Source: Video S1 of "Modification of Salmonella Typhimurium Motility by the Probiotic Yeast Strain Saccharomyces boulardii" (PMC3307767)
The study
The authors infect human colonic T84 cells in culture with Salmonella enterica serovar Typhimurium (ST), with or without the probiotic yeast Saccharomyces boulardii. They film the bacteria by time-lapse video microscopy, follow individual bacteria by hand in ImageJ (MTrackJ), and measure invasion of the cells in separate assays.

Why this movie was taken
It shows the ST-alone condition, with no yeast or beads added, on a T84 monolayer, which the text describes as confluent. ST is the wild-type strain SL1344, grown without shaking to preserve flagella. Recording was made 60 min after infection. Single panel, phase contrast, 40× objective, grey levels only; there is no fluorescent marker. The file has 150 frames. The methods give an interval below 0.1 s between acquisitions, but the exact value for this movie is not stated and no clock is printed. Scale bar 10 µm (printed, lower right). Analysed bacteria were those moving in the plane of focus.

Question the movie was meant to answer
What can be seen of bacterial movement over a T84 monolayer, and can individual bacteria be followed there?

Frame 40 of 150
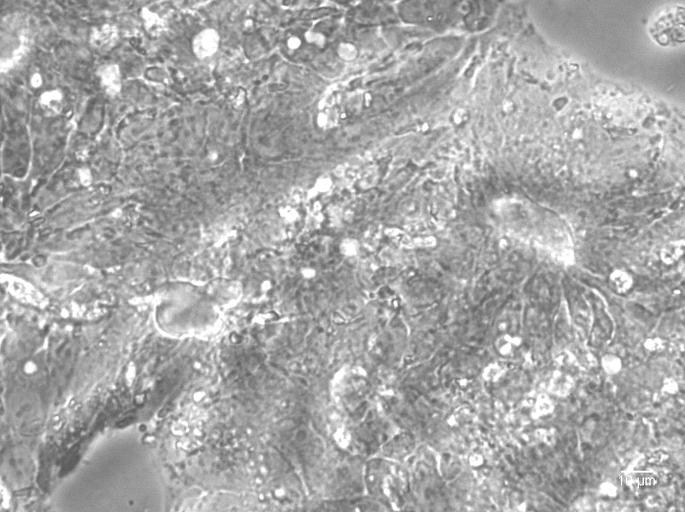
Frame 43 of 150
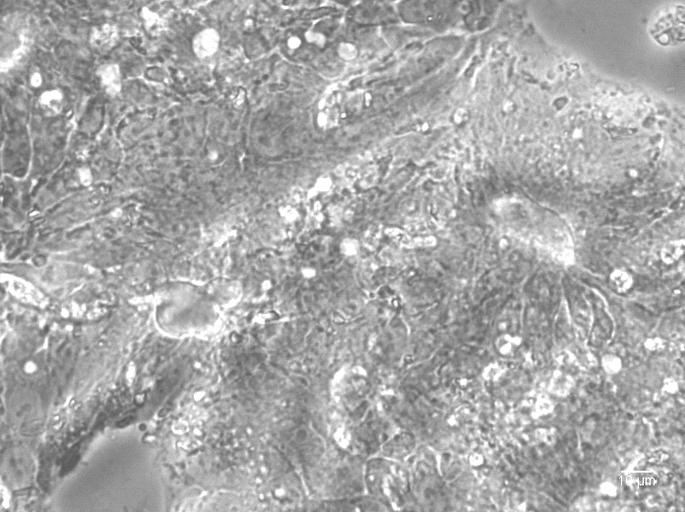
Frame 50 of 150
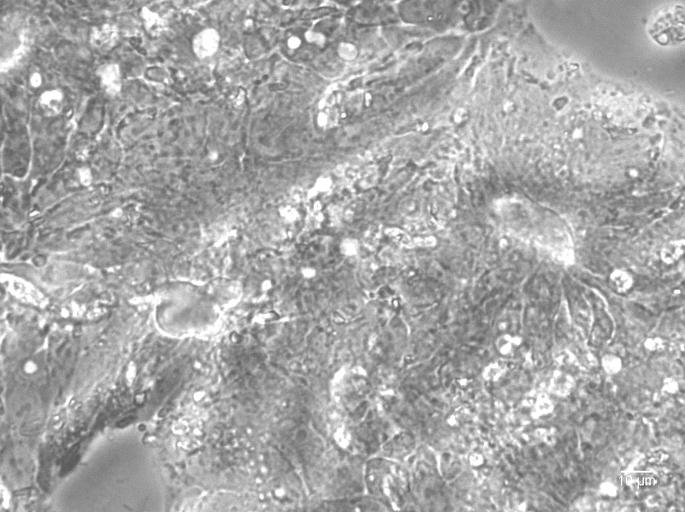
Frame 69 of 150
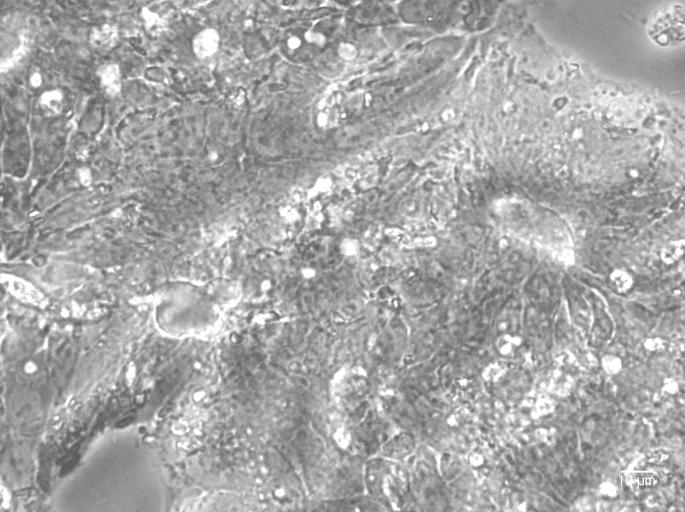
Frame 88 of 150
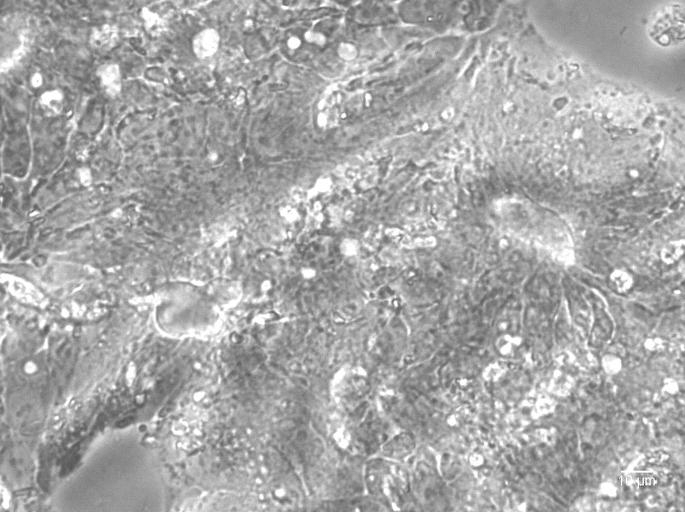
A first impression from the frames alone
A micron-scale body rolls along a fixed cell border just after a small body appears beside it. Seen: this is the clearest displacement in an otherwise still sheet. A cluster of a few bright granules turns, moves about 4 µm at frames 63-69, creeps on to about frame 73 and settles, while bright spots on the same border keep their place. A small bright body is next to it at 57-59. At a minimum of about 6 µm/s the move is fast for ordinary vesicle transport (established knowledge). Inference: a bacterium pushes, or is attached to, loosely held debris or a shed vesicle. If so, swimmers can shift material on the cell surface.

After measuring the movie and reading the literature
Swimming Salmonella likely shoves loose debris across cells
Once in one movie of human gut cells, a loose blob about four and a half micrometres wide turned over and moved almost its own width just after a bacterium-sized spot reached it, and a rod-shaped swimmer left its side as it came to rest; swimming Salmonella also jolt plastic beads in another movie of the paper.

This rests on one event in one movie, and the control that would settle it, a cell sheet with non-motile or no bacteria, is not in the paper.

The movement is real. A refractile body about 4.5 µm wide keeps near its place for 58 frames, turning only slowly, then rolls over and travels about 3.8 µm between frames 60 and 73 while nearby granules stay still. No other spot in the field changes so abruptly, and drift is negligible.

The first reader's small body is there: a blurred ring at frame 56 sharpens to a spot that meets the body's edge by frame 60, and motion begins. A further detail helps. A small object lies on the right side around frames 67-72 as the body travels left, and a short rod swims away from that side in frames 73-77 at 5-10 px per frame. I could not follow one object through frames 60-66, so these may be two bacteria. At least one other near pass, at frames 95-96, left the body where it was.

The bead movie S7 shows that motile Salmonella can do this. Rods meet beads in all three jumps inspected. Eight of ten large bead moves, on 6 of 26 beads, had a dark object at the edge; by frames this is 92%, against 59% expected when contact times are shifted (p = 0.0025). But contact seldom moves a bead: 20 of 223 contact episodes. Two of the ten large moves had no detected contact, and only 67% of moves with contact went away from the object. With yeast and flagella-less bacteria (S9), none of 8 objects made a large move and small moves were not linked to contact. Yeast are not beads, so this comparison is suggestive.

A bacterial push is the best explanation, about 75%; coincidental release of a body that was already loose is the main rival. Arrival, movement and departure are seen. Cause, force and the body's identity as vesicle or debris are inferred.

The paper uses Video S1 only to say tracking failed there; the text read and Figures 1, 2, 4, 5, 6 and 7 concern how obstacles change bacteria. Bacteria pushing beads is established, and Salmonella is known to meet obstacles and debris on host cells. What remains is one clear example of a known effect on a host-cell sheet.

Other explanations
1. Spontaneous release or tether snap, or cell-driven motion, with bacteria coincidental: about 0.17. For: already loose and turning; most contacts move nothing; some beads also move with no detected contact. Against: arrival and departure bracket its only large translation in 150 frames. 2. Thermal motion: below 0.02. A 4.6 µm sphere moves about 0.9 µm rms in 1.4 s (calculation from established physics, wall ignored); observed 3.8 µm. 3. Transport inside the cell: about 0.02. For: the body is on the cell. Against: whole-body turning, peak about 0.7 µm per frame. 4. Bacterium trapped inside the body: about 0.02. For: internal pattern turns. Against: a rod is seen leaving from outside. 5. Flow, drift, refocus or splice: about 0.02. For: the ring pattern changes partly as focus would. Against: neighbours still, no global jump.

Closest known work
Nearest: PMC11509676 (opened by keyword): swimming Serratia collide with and push 2.8 µm beads in jump-like moves, bacteria mostly behind the moving bead. Same mechanism and signature; differs in species, air-water interface, no host cells. What is left as new: one instance with a natural body on a T84 sheet. PMC9325389 (opened by keyword): Salmonella paths over a monolayer altered by collisions with debris; effect on the bacterium only in the passage returned. PMC3406100 (opened by keyword): Salmonella stop at rounded cells and glass beads and may leave again; no moved obstacle in the passages read. PMC8805028 (opened by keyword): microbes on human intestinal epithelium; nothing relevant returned. Abstract only: PMC4992151, algae carry microparticles by rare close encounters; PMC9407364, bacteria inside vesicles propel them.

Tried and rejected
First crop was the wrong place. First tracks were swamped by background, replaced by background-subtracted tracking. Other changing spots in S1: none as abrupt, lowest window correlation 0.65; a dark round body at the lower-left gap shifts a few pixels without a jump. First S7 tracker crashed, replaced. The first S7 comparison, 79% and 92% contact against a 33% base, was too generous because beads differ in contact rate; the fair null is 54% and 59%. S9: (388,268), 9.1 px, is a tracker jump in a yeast cluster that looks still and was excluded; (152,285), 4.8 px in 14 frames, is unexplained but shows no visible jump; one edge object was dropped by the contact test. S5 track lost its target. S3, S4 and S6 not opened.

